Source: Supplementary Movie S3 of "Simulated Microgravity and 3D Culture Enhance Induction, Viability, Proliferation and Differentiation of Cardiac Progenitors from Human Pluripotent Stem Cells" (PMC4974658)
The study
The authors turn human pluripotent stem cells into cardiac progenitors, force them to aggregate into small 3D "progenitor cardiac spheres" in microwells, and expose the spheres to simulated microgravity on a random positioning machine for 3 days. They compare these cultures (3D-MG) with spheres kept in standard gravity (3D-SG) and flat cultures in standard gravity (2D-SG).

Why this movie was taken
It shows the 3D-MG culture at differentiation day 20; Movies S1 and S2 show 2D-SG and 3D-SG at the same day. The cells are probably from IMR-90 iPSCs induced with activin A and BMP4, aggregated from day 4, under simulated microgravity for about days 5-8, then in standard gravity; the caption does not name the line. Single panel, greyscale transmitted-light view of living spheres, with no fluorescent marker. 100 frames; frame interval, playback speed and scale are not given.

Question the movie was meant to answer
What movement, if any, do the spheres show at day 20, and how widespread is it across the field?

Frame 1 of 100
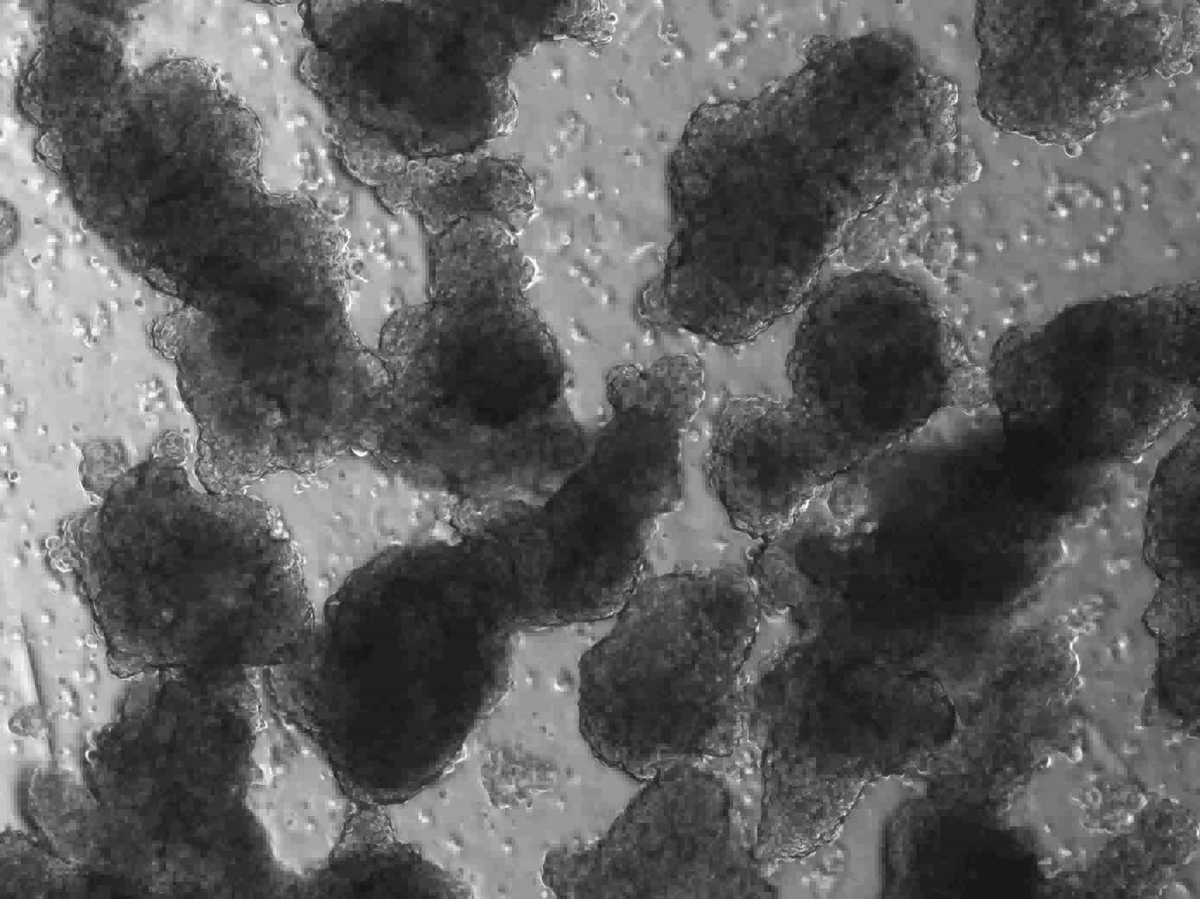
These are cardiac spheres at day 20: progenitors aggregated in microwells that should by now include cardiomyocytes, probably alongside some non-muscle cells. In stem-cell-derived cardiomyocytes generally, immature cells fire spontaneously, driven by membrane pacemaker currents and calcium cycling from the sarcoplasmic reticulum. Each action potential admits calcium, which triggers further release, and calcium binding to troponin lets myosin pull on actin in the sarcomeres. Gap junctions pass the depolarisation between cells, while adherens junctions and desmosomes transmit the force, so a coupled aggregate can shorten as one unit. The movie asks whether spheres with a microgravity history do this, and whether many do or only a few.

At this moment the tissue is compact and many cells deep, since the cores block most of the transmitted light while thinner margins show individual rounded cells. Few spheres remain separate: many are joined into elongated chains and bridged by narrower necks, which suggests they fused after aggregation and could give electrical or mechanical continuity between neighbours. Small rounded bodies between them are probably shed or dead cells. Most borders are smooth and cohesive, consistent with living tissue, but without a marker one still frame cannot identify cardiomyocytes or tell contraction from rest.

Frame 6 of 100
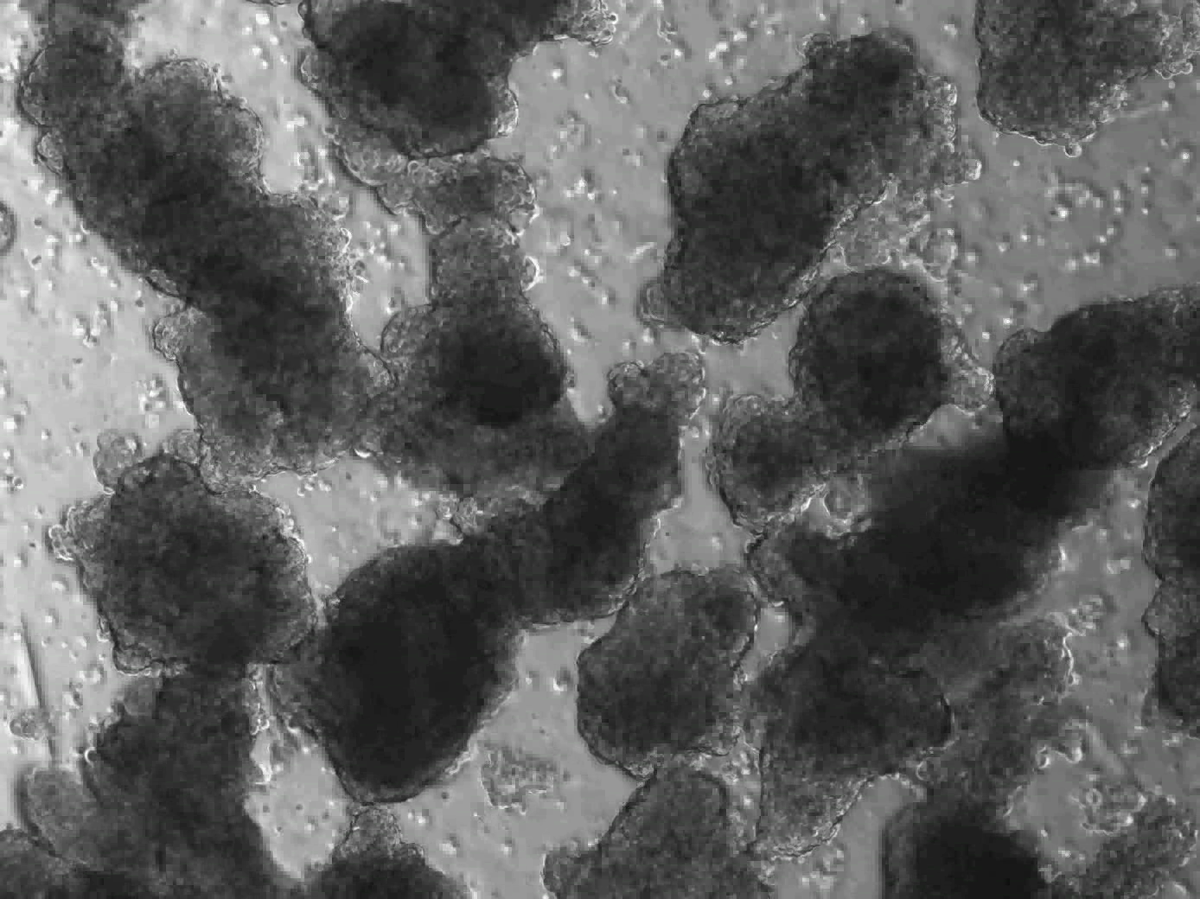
Several aggregates now shorten, most likely the first visible heartbeat-like contractions in this field, but they do not start together. The fused tissue at lower right moves first, at frame 5, when its rounded lower lobe is drawn in and its upper lobe shifts. The sphere beside the large dark aggregate at lower left follows one frame later and is the strongest mover: its angular outline becomes rounder and the small cell clusters on its upper edge swing inward by about 7% of the sphere's width. The upper-right aggregate and the round sphere near the neck shift earlier in the interval, more gently. The loose bodies on the dish hold their places, so the tissue itself moved, not the whole view.

Such a quiet-then-sudden pattern suits coupled cardiomyocytes fired by a shared action potential within each aggregate better than slow cell migration. The one-frame lead at lower right could be conduction delay or two separate pacemakers that happen to fire close together; passive tugging could explain the smaller shifts nearby. No return to the starting shape is visible yet in the lower-left sphere, so whether this is shortening or relaxation, and whether it is rhythmic, remain open.

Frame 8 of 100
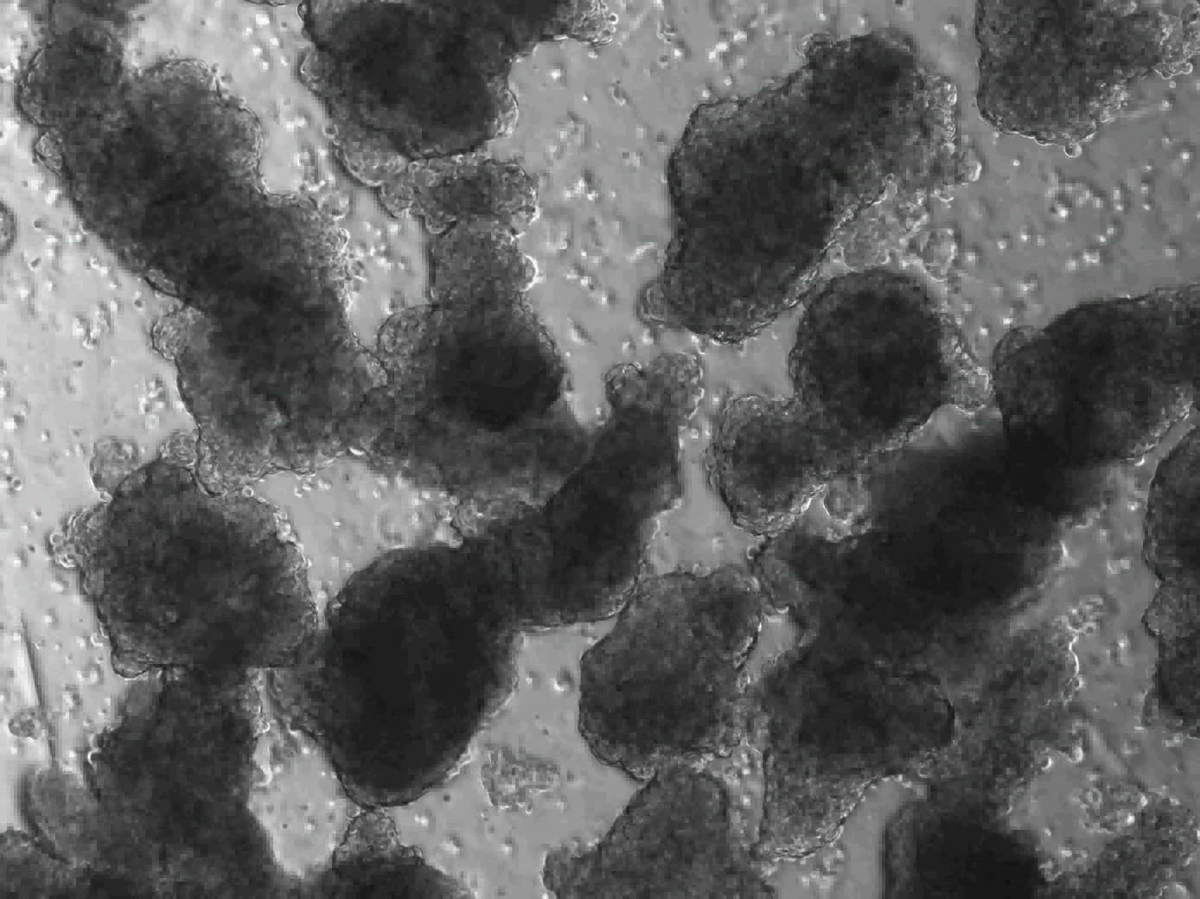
The tissue moves again, probably as the next phase of the same beats. The fused tissue at lower right, which moved first, is also the first to go back, losing about two-fifths of its displacement by frame 7 and most of it by frame 8. The lower-left sphere is still fully rounded at frame 7 and then starts to return: by frame 8 it has recovered about a third of its movement, its outline is more angular, and the small cell clusters on its upper edge move back with it. The sphere at lower centre also eases back, while the loose bodies stay in place.

A partial return toward the earlier shape would fit relaxation: calcium is pumped back into the sarcoplasmic reticulum and out of the cell, troponin releases the actin sites, and stretched cell contacts and matrix recoil. The opposite assignment, with this as the shortening phase, is still possible. The large dark aggregate is carried a little way by the sphere beside it, which mechanical contact alone could explain. One reversal does not show rhythm.

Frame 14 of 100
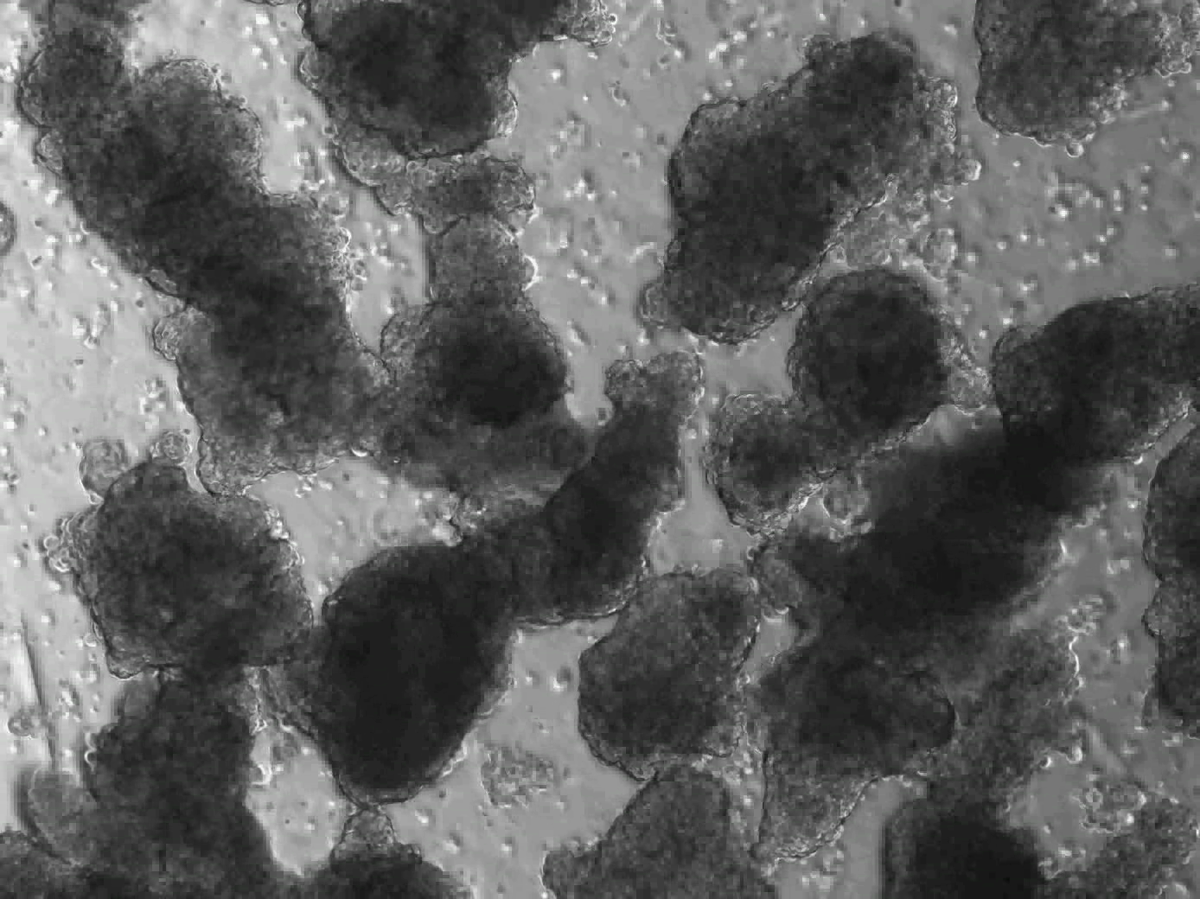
The lower-left sphere finishes relaxing, quickly at first and then slowly. The small cell clusters on its upper edge have recovered two-thirds of their movement by frame 9, then creep outward for about five more frames before the sphere is fully back in its angular shape. A fast return with a slow tail suits crossbridges letting go as calcium is cleared, followed by viscoelastic recoil of the stretched contacts and matrix. This modestly strengthens the reading that the earlier rounding was shortening.

Other tissue is active while this sphere rests. The upper-right aggregate shifts and holds at about frames 10 to 13, the round sphere beside it moves and partly returns between frames 10 and 13, and the sphere at lower centre shifts at about frames 9 to 11. These displacements are only one or two percent of an aggregate's width, but they fall out of step with the lower-left sphere, which suggests separate pacemaker sites. At the very end, the large dark aggregate and the tip of its neck begin to move while the lower-left sphere is still nearly at rest, so this movement starts in the dark aggregate or neck.

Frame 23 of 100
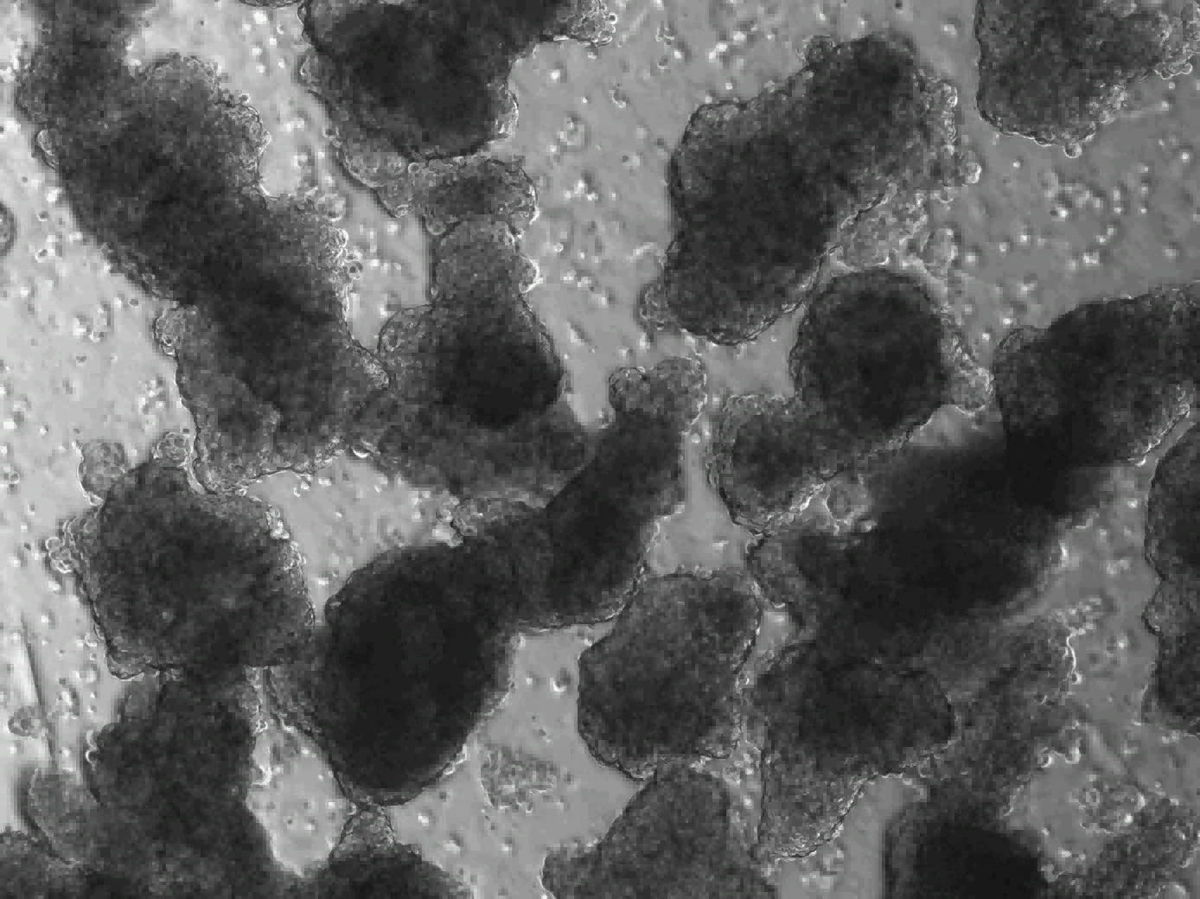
The large dark aggregate and its neck beat on their own. They began to move at frame 14 and peak at frame 15, when the aggregate shifts toward the lower-left sphere, its far lower margin draws in and the neck shortens and turns slightly; they are back by about frame 17. The lower-left sphere is displaced in the direction opposite to its own beat and one frame behind the neck, so it is probably being pushed by its neighbour. The dark aggregate therefore contains, or is joined to, contracting tissue, most likely coupled cardiomyocytes.

After that, other aggregates take their turn. The topmost aggregate shifts at frames 19 to 22, the upper-right aggregate at frames 20 to 23, and tissue at the right edge at frames 20 to 23. At frames 22 and 23 the fused upper-left chain contracts abruptly: its lower part shortens by about 2% along its length, the cell cluster on its outer flank is drawn upward, and its upper flank bulges outward. The fused tissue at lower right contracts again at frame 23, about 18 frames after its first beat. The lower-left sphere stays at rest through these later events, so no single pacemaker drives the field.

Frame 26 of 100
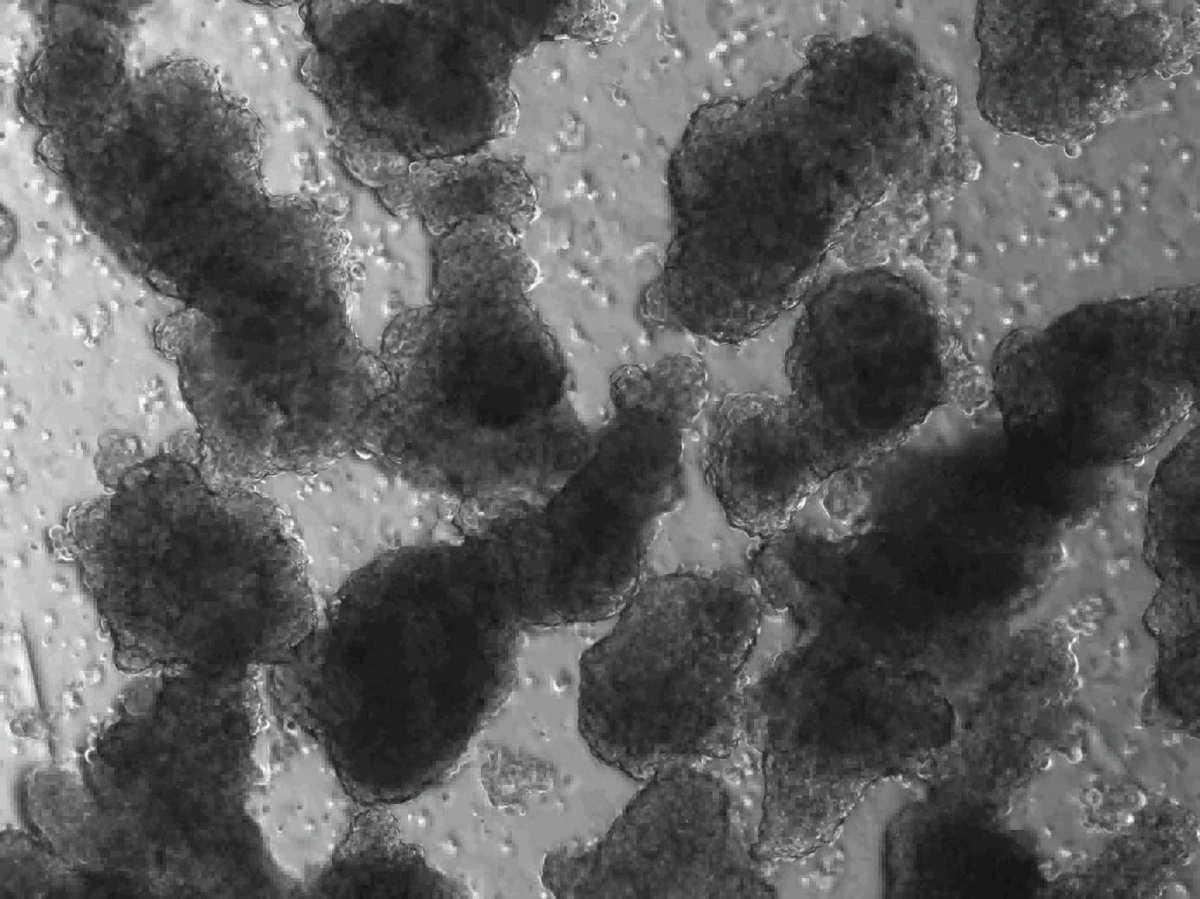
The lower-left sphere contracts again, repeating the movement of its first beat. It holds still at first, then abruptly rounds up at frame 26, and the small cell clusters on its upper edge are pulled inward again by the same distance. The round sphere near the neck also shifts, starting at frame 25. Recurrence after a rest, in the same direction and size, supports spontaneous firing of coupled cardiomyocytes and strengthens the reading of rounding as shortening. The two contractions are about 20 frames apart, but one interval cannot show regularity.

The fused tissue at lower right reached its peak at frame 24 and is already relaxing when the lower-left sphere fires. It led by one frame in the first round and leads by about three now. A fixed conduction delay would have repeated, so two separate pacemakers with slightly different rates are the better reading. The upper-left chain settles by frame 25, two or three frames after it contracted, probably by relaxation. The large dark aggregate is carried along with the lower-left sphere this time, the reverse of what happened at frame 15.

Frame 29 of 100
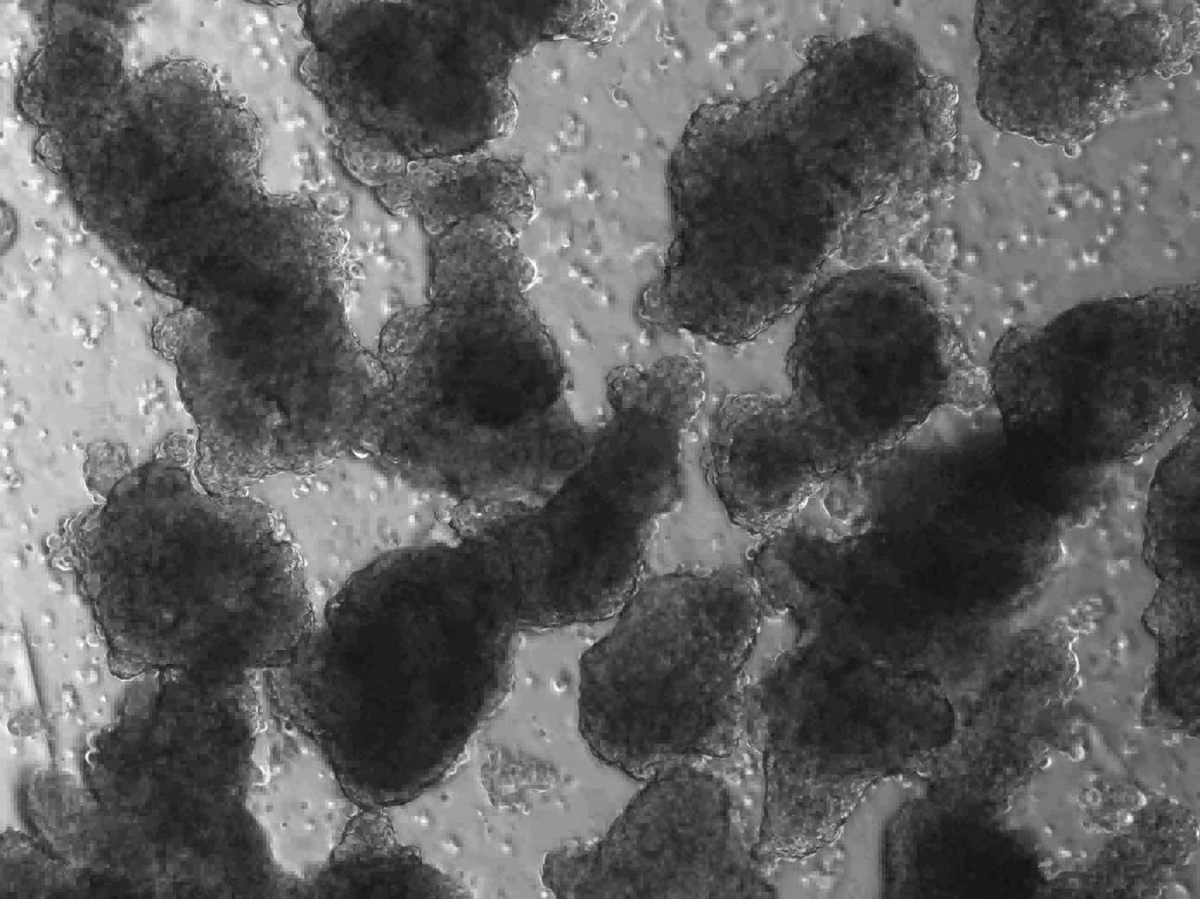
The lower-left sphere probably relaxes here, completing its second visible beat. It stays rounded at first, then shifts abruptly: the small cell clusters on its upper edge move back outward and one re-emerges in the gap beside the upper-left chain. They move slightly further by the end, as in the late recoil seen after the first beat. The loose bodies hold their places.

Shortening followed about two frames later by return matches the first beat, so the coupled cells appear to repeat the same mechanical cycle, as expected if calcium removal ends each contraction in a similar way. This strengthens the beating interpretation, although two cycles still cannot establish a steady rate.

The large dark aggregate and its bridge, and the round sphere near its neck, also shift modestly as the lower-left sphere recoils. Shared excitation could explain this, but so could mechanical pulling through tissue contacts; shape alone cannot separate them.

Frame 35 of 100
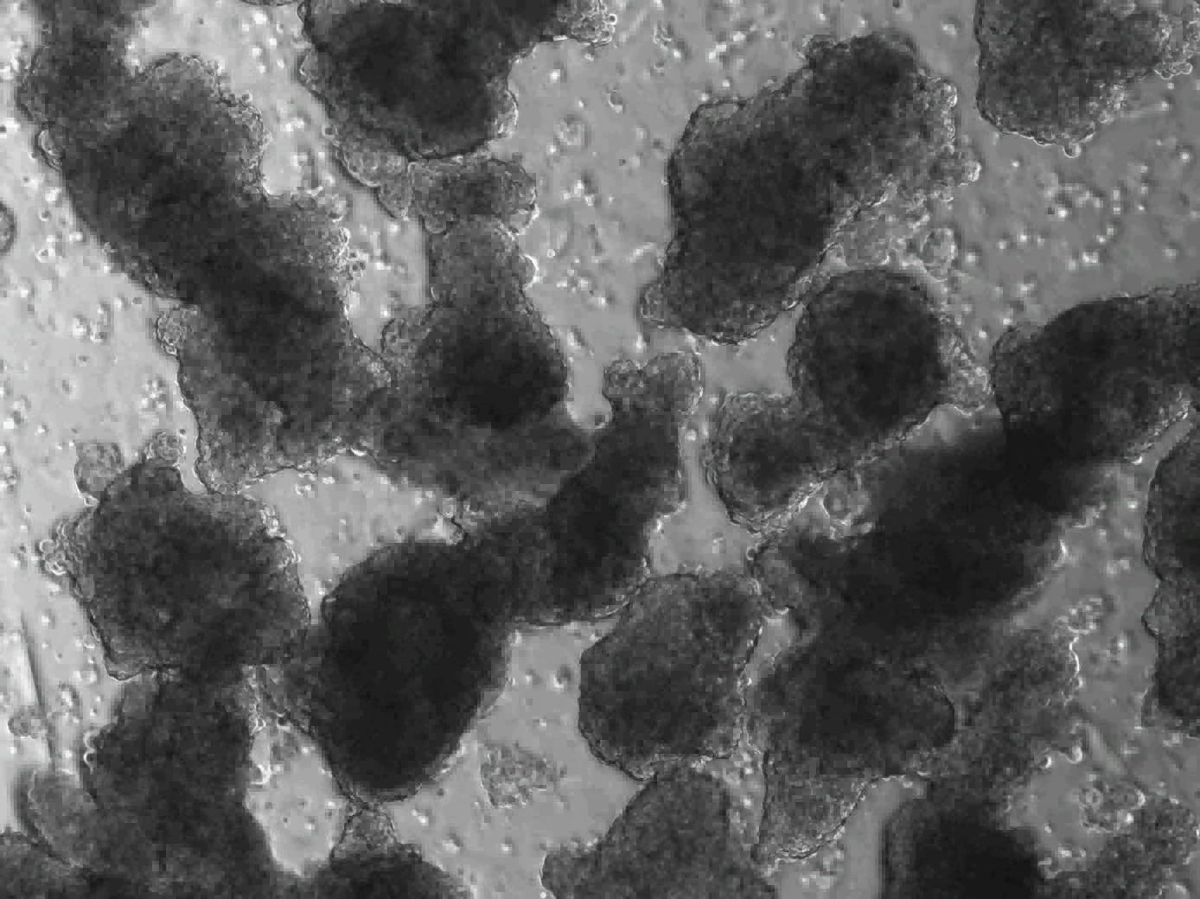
Two tissues beat near the end of this interval, while the lower-left sphere is between its own beats. The large dark aggregate and its neck contract for a second time, starting at frame 34 and peaking at frame 35: the aggregate again shifts toward the lower-left sphere, its far lower margin draws in, and the tip of the neck moves, exposing a small gap beside the dark sphere. The same movement peaked at frame 15, so this tissue has repeated its cycle after about 20 frames, roughly half a cycle out of step with the lower-left sphere. That sphere had settled almost completely after its beat and is now pushed outward, which opens the slit facing the upper-left chain.

The fused upper-left chain also contracts, at frames 34 and 35: its lower part shortens by nearly 2% and the cell cluster on its outer flank is drawn up. Its two contractions are about 12 frames apart against about 20 for the sphere, which favours separate pacemaker sites. Earlier in the interval the upper-right aggregate shifted again at about frames 29 to 32 and the sphere at lower centre at frames 30 to 32, both without the lower-left sphere. Two events in each tissue cannot yet establish a rate.

